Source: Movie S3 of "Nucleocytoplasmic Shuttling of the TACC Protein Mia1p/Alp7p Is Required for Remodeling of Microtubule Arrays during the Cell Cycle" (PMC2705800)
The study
The authors work with the fission yeast Schizosaccharomyces pombe, whose nuclear envelope stays intact in mitosis. They ask how the microtubule-associated TACC protein Mia1p/Alp7p is distributed between nucleus and cytoplasm, and what this means for microtubule arrays through the cell cycle. In the mia1-MutNES4 strain, four leucine/isoleucine residues in a C-terminal nuclear export sequence of Mia1p are changed to alanine at the chromosomal locus.

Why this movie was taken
It follows live mitotic mia1-MutNES4 cells expressing Atb2p-GFP (alpha-tubulin, marking microtubules including the mitotic spindle; shown as white on dark). One panel, one channel. Each frame is a maximum projection of 7 confocal planes 0.6 µm apart, with imaging at 30 s intervals. Cells were in sealed chambers with 2% agarose YES medium. No clock or scale bar is visible in the frames seen. Movie S4 has the same caption; this file is taken as S3 from its caption and file order.

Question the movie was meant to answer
How do spindle microtubules look and behave over time in mitotic cells carrying this mutation?

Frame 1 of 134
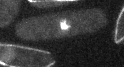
The central cell has taken down its interphase array and put its polymerised tubulin into a young mitotic structure. Atb2p-GFP is concentrated in a compact mass near mid-cell, where the nucleus should lie, while the cytoplasm holds only a diffuse haze, probably unpolymerised tubulin. Neighbouring cells keep long microtubule bundles along their sides, consistent with interphase, and in one the bundle seems to bend around the cell tip.

In fission yeast the nuclear envelope stays closed in mitosis, so tubulin and its regulators must enter the nucleus. There, spindle pole bodies embedded in the envelope nucleate microtubules that interdigitate into a short bar, capture kinetochores and then elongate. Mia1p/Alp7p, with its partner Alp14p, is known to promote microtubule assembly and organisation at the poles. Crippling its export signal should leave more Mia1p in the nucleus; the movie asks what that does to the spindle.

Here the mass is stubby, with short projections at angles to one another, rather than the slim bar usual in an early wild-type spindle. These may be extra intranuclear microtubules or a spindle whose poles have not yet aligned; a tilted spindle flattened by projection could also look compact. The poles and envelope are unlabelled, so one frame cannot decide.

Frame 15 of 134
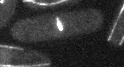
The mitotic cell resolves its irregular tubulin mass into a bipolar-looking spindle over about 7 minutes at 30 s per frame. Short microtubules project from the mass early on, including a side spike that is later gone, and the body narrows into a dense, tapered bar, only modestly longer than before. Microtubules from opposite poles are probably being bundled into a common axis, while misdirected ones shrink or are captured. This favours a spindle still being organised at the start, though rotation out of a tilted view could also slim it. Excess nuclear Mia1p might explain the early bulk, but no wild-type cell is shown for comparison.

The spindle lies across the cell, steeply angled to the long axis along which the chromosomes must eventually separate. One end is broader, perhaps from uneven microtubule numbers or tilt. Slow elongation fits prophase or metaphase, before anaphase B.

Meanwhile, one neighbour's interphase bundle shortens as another extends toward the cell tip, showing normal-looking cytoplasmic turnover.

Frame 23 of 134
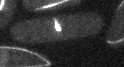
The mitotic cell holds its spindle at a roughly constant length for these 4 minutes, so anaphase B has not begun. Inward and outward forces may be balanced while kinetochores attach, although neither kinetochores nor poles are labelled. The Atb2p-GFP mass stays wedge-shaped, broad at one end and tapering to a tip that is faint by the end. This persistent asymmetry makes my "bipolar-looking" reading less secure: microtubules could be splaying from one dominant pole, or the two halves could carry unequal microtubule numbers. Tilt remains possible. Excess nuclear Mia1p might favour such a bulky array, but that is a guess.

The neighbours' interphase microtubules turn over much faster. One cell's bundle grows along its side to the tip within a few frames; in another, a bundle reaches the tip and then shrinks back, consistent with catastrophe there. Cytoplasmic microtubules therefore still assemble and disassemble dynamically in this strain.

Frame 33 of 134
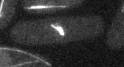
The spindle fails to hold its microtubules in one tight bundle. Over these 5 minutes Atb2p-GFP first gathers into a slim, fairly even bar, so the wedge shape I called persistent was not fixed. One end then splits into two prongs while the other stays joined. The inner prong shortens and fades, leaving a thin projection set at an angle to a thick, bent body.

Microtubules rooted near the coherent end have probably splayed apart, some missing the opposite pole or losing their crosslinks, and one group then shrinking. Alternatively, the thin prong may be the real interpolar link and the thick body excess polymer beside it. Tilt alone would not easily make a fork. Excess nuclear Mia1p could promote such surplus growth, but that remains a guess.

End-to-end length grows by a quarter to a third, mostly by 13.5 minutes, with a brief dip as the fork opens. This is the first clear lengthening, but it is too small to be anaphase B, 16 minutes into the movie. An unresolved attachment could be delaying it through the spindle checkpoint, though kinetochores are unlabelled. Neighbouring cells still lose and regrow interphase bundles.

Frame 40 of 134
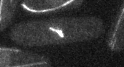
The mitotic cell keeps its spindle forked rather than restoring one bundle, and 3.5 minutes later it still has not entered anaphase B. The thin arm persists and thickens for a while before slimming again, whereas a short second prong on the thick body projects, flattens into the body, re-emerges and then shrinks back. The prong I described as fading was therefore not a one-off loss. Its recurrence suggests microtubules repeatedly growing from the broad end without a stable anchor, while the long-lived arm more probably holds the interpolar link. Flexing or tilt could contribute, and the poles remain unlabelled. End-to-end length is almost unchanged, so any outward sliding is still being balanced or withheld.

In one neighbour, an interphase bundle lengthens and bows, perhaps as growth pushes its ends against the cortex. In another, microtubules extend to the cell tip, and in a third a long one reaches the tip, then shortens sharply within about a minute, consistent with catastrophe.

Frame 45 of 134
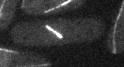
The mitotic cell now consolidates its forked spindle into one straight bipolar-looking bar. Over 2.5 minutes the bend and side prong disappear, the thin arm brightens with Atb2p-GFP, and the thick body swings into line with it. Stray microtubules have probably shortened or been zippered onto the arm by crosslinkers, which supports the arm as the interpolar link. The fork was therefore a reversible state, not a lasting failure to bundle.

End-to-end length rises by about a fifth, mostly in the first two minutes, then levels off. Straightening explains part of this, and some polymerisation or sliding, or a flatter tilt, could supply the rest. It is too small and brief to call anaphase B. The still-swollen end suggests unequal microtubule mass.

In the neighbour above, the bundle curling around the cell tip thins, then retracts sharply, as if several microtubules underwent catastrophe within a minute, while another neighbour's bundle extends and bows.

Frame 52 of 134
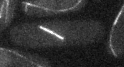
The mitotic cell lengthens its spindle by about a third over 3.5 minutes, mostly in the first 2.5, then more slowly, while turning it a few degrees toward the long axis. This may be the start of anaphase B, with kinesin-5-type motors sliding overlapping microtubules apart. The slowing also fits late metaphase or a brief force imbalance, and lessening tilt could add apparent length, so sustained elongation is needed to decide.

A side prong briefly re-emerges at the swollen end, then disappears as that end slims. The straightness and nearly even ends strengthen the bipolar reading and weaken that of a single dominant pole. Excess polymer has probably depolymerised or been zippered into the bundle; both fit the narrowing. Atb2p-GFP now dips near the middle, perhaps because kinetochore microtubules thicken each half while fewer cross the centre.

In neighbours, interphase bundles lengthen and bow along the cortex, and the upper cell's reaches the tip, where polymer lies at a sharp angle, perhaps a buckled end or a second bundle.

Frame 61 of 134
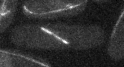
The mitotic cell lengthens its spindle only slowly, by about a sixth over 4.5 minutes. The earlier spurt has therefore not become sustained fast elongation, and 30 minutes into the movie the spindle still spans roughly a third of the cell. In wild-type fission yeast, anaphase B would normally cover far more distance in this time. The pace better fits a prolonged metaphase-like state, or very slow outward sliding, and the turn toward the long axis has also stalled.

Microtubule mass becomes unevenly distributed along the spindle. Atb2p-GFP stays dense along one half and near the opposite end, with a thinner, dimmer bridge between. Pole-linked microtubules, perhaps kinetochore fibres, probably end there, leaving fewer interpolar ones to carry the load. Depolymerisation of surplus polymer could look similar. A very faint filament near the thicker end in the last frame may be a stray microtubule.

In the right-hand neighbour, half the bundle is lost within about a minute, consistent with catastrophe, while the lower neighbour's bundle extends.

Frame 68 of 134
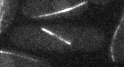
The mitotic cell holds its spindle nearly stalled, adding only about 5% to its length in 3.5 minutes. Anaphase B therefore still has not taken hold 34 minutes into the movie. The spindle spans about a third of the cell, roughly 4 µm if the cell is of typical size, so it is probably long for a wild-type metaphase spindle without being in sustained elongation.

The imbalance between its halves persists: Atb2p-GFP stays dense from one end to an abrupt step short of the middle. The opposite half flickers, but finishes slimmer. Many microtubules from the dense end probably stop at that step, perhaps as kinetochore fibres or surplus polymer, leaving a weak interpolar bridge. The faint side filament is gone within a frame, as expected of an unstable microtubule.

In the upper neighbour, a new bundle grows toward the tip as the old curled one disappears. The right neighbour's bundle collapses, then regrows to the tip within about three minutes, so cytoplasmic assembly remains vigorous while the spindle stalls.

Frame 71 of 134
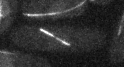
The mitotic cell keeps its spindle stalled: length changes by only a few percent in 1.5 minutes, within frame-to-frame variation, so anaphase B remains absent 35 minutes into the movie. One half stays densely filled with Atb2p-GFP to an abrupt step. The opposite half regains some polymer inward from its end, leaving a narrower dim gap near the middle. Two pole-linked sets of unequal mass, joined by a few interpolar microtubules, would fit this, and the flickering weaker half suggests that its microtubules still turn over. Kinetochores would be needed to tell their fibres from surplus polymer.

Cytoplasmic microtubules change much faster. The lower neighbour's bundle loses over half its visible length within 30 s, and the right neighbour's shrinks back in the last minute, both consistent with catastrophe. The upper neighbour's bundle reaches the tip, curls along it, then loses the curled end within one frame. Tip-associated catastrophe therefore still limits growth here.

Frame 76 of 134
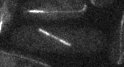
The mitotic cell still creeps rather than elongates: its spindle gains roughly 5% in 2.5 minutes, close to measurement variation, so there is no clear anaphase B about 38 minutes into the movie. Its internal balance shifts more. The dense half loses polymer from its inner side, most clearly in the last frame, and the opposite half stays well filled, leaving two similar pole-linked segments joined by a longer, dimmer bridge. The strong asymmetry I described was thus not fixed. Surplus microtubules, or kinetochore fibres, may be shortening toward the pole. Shortening fibres would suit anaphase A, but without labelled chromosomes that is only a guess, and the change needs to last.

In the lower neighbour, a bundle regrows steadily to several times its visible length, and the right neighbour's also re-extends. In the upper neighbour, Atb2p-GFP concentrates in a short segment, probably several bundled microtubules, while a thin extension reaches the tip and curls there in the last frame, as if its growing end were deflected by the cortex.

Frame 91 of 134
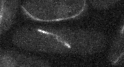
The mitotic cell's spindle now yields in its middle instead of elongating. Its ends move about 7% further apart over the first 5 minutes, then stop while the thin bridge bends and frays. A slight kink at about 40 minutes straightens within a minute. A stronger one appears at 44 minutes, springs almost straight by 44.5, and returns more strongly at 45 minutes, with two strands visible toward one end. The spindle's path is then longer than its end-to-end distance, which suggests buckling, at first reversible: bridge microtubules may keep growing or sliding while the poles are held back, or a few poorly crosslinked ones may give way under compression. Uneven side forces could also bend it.

The inner-side polymer loss I noted did not last: the dense half refills, then both pole-linked segments shorten, the lower one most. Anaphase A thus remains unsupported.

The upper neighbour's dense segment disperses within 1.5 minutes, and its bundle then grows long and bows around both cell ends, as if pushing on the cortex, while the lower neighbour's disappears.

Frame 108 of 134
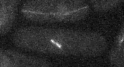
The mitotic cell's spindle collapses, then starts to rebuild. By 46.5 minutes it has folded into a triangle: one dense bundle from each end pivots to meet at a side hinge, while a thin strand still spans the ends directly. Separation of the ends falls by about 40% within 1.5 minutes, and by 49 minutes little remains but two neighbouring spots. The bridge probably buckled beyond what its crosslinkers could hold, letting inward forces, perhaps kinesin-14 or envelope tension, draw the poles together as microtubules depolymerised. Tilt alone would not produce the hinge and polymer loss.

This supports the buckling reading and fits failed anaphase onset. From about 51 minutes Atb2p-GFP regathers into a short, brightening bar, about a third of the former length, so pole nucleation evidently persists. A faint filament already leaves the remnant during the collapse, from about 48.5 minutes. It extends toward one cell end, about a fifth of the cell's length, and shrinks away by 53.5. It lasts too long for a fleeting stray; it reaches past the nuclear haze, so it may be a cytoplasmic astral microtubule, or a nuclear one pushing out the envelope.

The upper neighbour's bundle retracts from both curled tips, and its cell goes from two bundles to one.

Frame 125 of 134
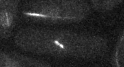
The mitotic cell repeats its failure on a smaller scale: the rebuilt spindle lengthens by about a fifth by 56 minutes, bends sharply at its dim middle by 56.5, and contracts to about half its end-to-end length by 57-58. It straightens and recovers most of its starting length by 60.5 minutes, shortens again for one frame at 61, then recovers. The collapse was therefore not a single accident. Outward growth or sliding probably loads a weak midzone until it yields, though flexing and tilt may exaggerate the shortening, especially the one-frame dip. Atb2p-GFP falls by only about a third, less than in the first collapse, so the segments pivot and draw together with partial depolymerisation. By 62 minutes, two bright segments again flank a narrow gap, as if two pole-linked sets share few interpolar microtubules. With no anaphase B or returning interphase array, the cell seems held in mitosis, possibly by the checkpoint.

The upper neighbour's bundle shrinks to a short central remnant, then regrows to both tips within about 1.5 minutes. Two bundles later converge into a dense segment toward one tip, probably by crosslinking, while the opposite end retracts.

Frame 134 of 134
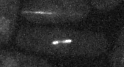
The mitotic cell rebuilds its spindle a further step, but the movie ends at 66.5 minutes without sustained anaphase B. The narrow gap between the two pole-linked segments closes first, leaving a short continuous bar until 64 minutes. The ends then move about 60-70% further apart within 1.5 minutes, and the length stops rising afterward. The spindle meanwhile swings through the cell's long axis and finishes about 16 degrees beyond it, as if its poles are not anchored. Two dense segments now flank a dim bridge, so renewed sliding or growth probably separated them. Its second half brightens within one 30-s frame as the neighbours also brighten slightly, so a tilted half coming into focus may explain part of the jump. The spindle still reaches only about half of its pre-collapse maximum, and its weak-looking midzone recalls the state that buckled before.

Across the hour, this cell assembles microtubules vigorously but repeatedly fails to hold a stable bipolar array. Excess nuclear Mia1p may be the cause, but one cell without a wild-type comparison cannot show it.

The upper neighbour's bundle disperses, grows toward both tips, then loses its curled end within 30 s, so cytoplasmic turnover persists.

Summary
Fission yeast divides its chromosomes inside an intact nucleus, so its spindle depends on tubulin and regulators brought in there. Normally, opposed microtubules overlap to form a bridge that keeps the poles apart and later elongates.

In this cell, the Atb2p-GFP mass starts compact and spiky (0 min), narrows by 7 min, forks at about 14-20 min and consolidates into a straight bar by 22 min. It lengthens in a spurt until about 25 min, then creeps to roughly two fifths of the cell length by 42 min with no sustained anaphase B. Its dim middle buckles at 44 min, straightens, and buckles again at 45. The spindle folds at about 46.5 min and contracts almost to two spots by 49 min. It regathers from about 51 min, bends and contracts again at 56.5-58 min, recovers, and re-extends after 64 min. The movie ends at 66.5 min with two dense segments and a weak bridge, about half the earlier maximum length. Meanwhile, neighbouring cells keep growing and losing interphase bundles.

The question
The movie answers partly. In this mia1-MutNES4 cell, the spindle forms and becomes bipolar-looking but is unstable: it forks (frames 29-40), creeps (61-86), buckles (89-91), collapses (about 92-99), rebuilds (from about 103), bends again (about 114-117) and partly re-extends (131-134). Wild-type spindles hold about 2 µm in metaphase (PMC6826280) and finish mitosis in about 30 minutes (PMC6391065). This one shows no sustained anaphase B in over an hour, although its slow growth could be an aborted elongation rather than a long metaphase.

The outcome is not uniform. A second mutant cell (Movie S4) also held a compact, many-armed array, for about 35 minutes, but then elongated steadily for about 20 minutes to some 70% of its cell length and took its spindle apart.

The movie cannot show why. It has no wild-type mitosis and no marker for Mia1p, poles, kinetochores or the envelope. Excess nuclear Mia1p is a plausible cause, but the protein normally accumulates in the nucleus in mitosis anyway (PMC4588043), so the fault may begin before mitosis. Laser exposure could contribute, though the Movie S4 cell finished over a similarly long series. Projection limits length measurements, but not the evidence for folding.

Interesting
The spindle fails at its dim middle: the bridge bends before both contractions and visibly frays in the first. Too few or poorly crosslinked interpolar microtubules may be unable to bear compression. I am confident of the buckling and moderately confident of this cause. In other work, weakening the CLASP Peg1p leaves unbundled microtubules and metaphase spindle collapse, partly rescued by extra Ase1p, whereas ase1-deleted spindles collapse mainly in anaphase (PMC6826280). Label Peg1p, Ase1p and the poles, and test whether modest Ase1p overexpression prevents buckling here.

After losing most of its polymer, the spindle regrows without an interphase array appearing; only one faint filament leaves the remnant, for about 5 minutes. Pole nucleation probably persists while the spindle checkpoint holds mitosis. The regrowth is clear; the checkpoint role is a guess. Follow Cdc13p and Mad2p with a kinetochore marker, and delete mad2 to see whether cells exit early.

Interphase bundles in neighbours sometimes curl around cell tips (for example frames 76 and 91), although catastrophes also occur there. The interphase mutant in Movie S1 likewise curls bundles around its tips and usually has one or two, whereas the two wild-type cells in Movie S2 mostly have three or more thinner-spread bundles that end at or before the tips. Reduced cytoplasmic Mia1p might alter bundle number or tip-associated catastrophe; with so few cells my confidence is moderate to low. Count bundles and compare curling and catastrophe rates with wild-type and mia1-deleted cells under identical imaging.

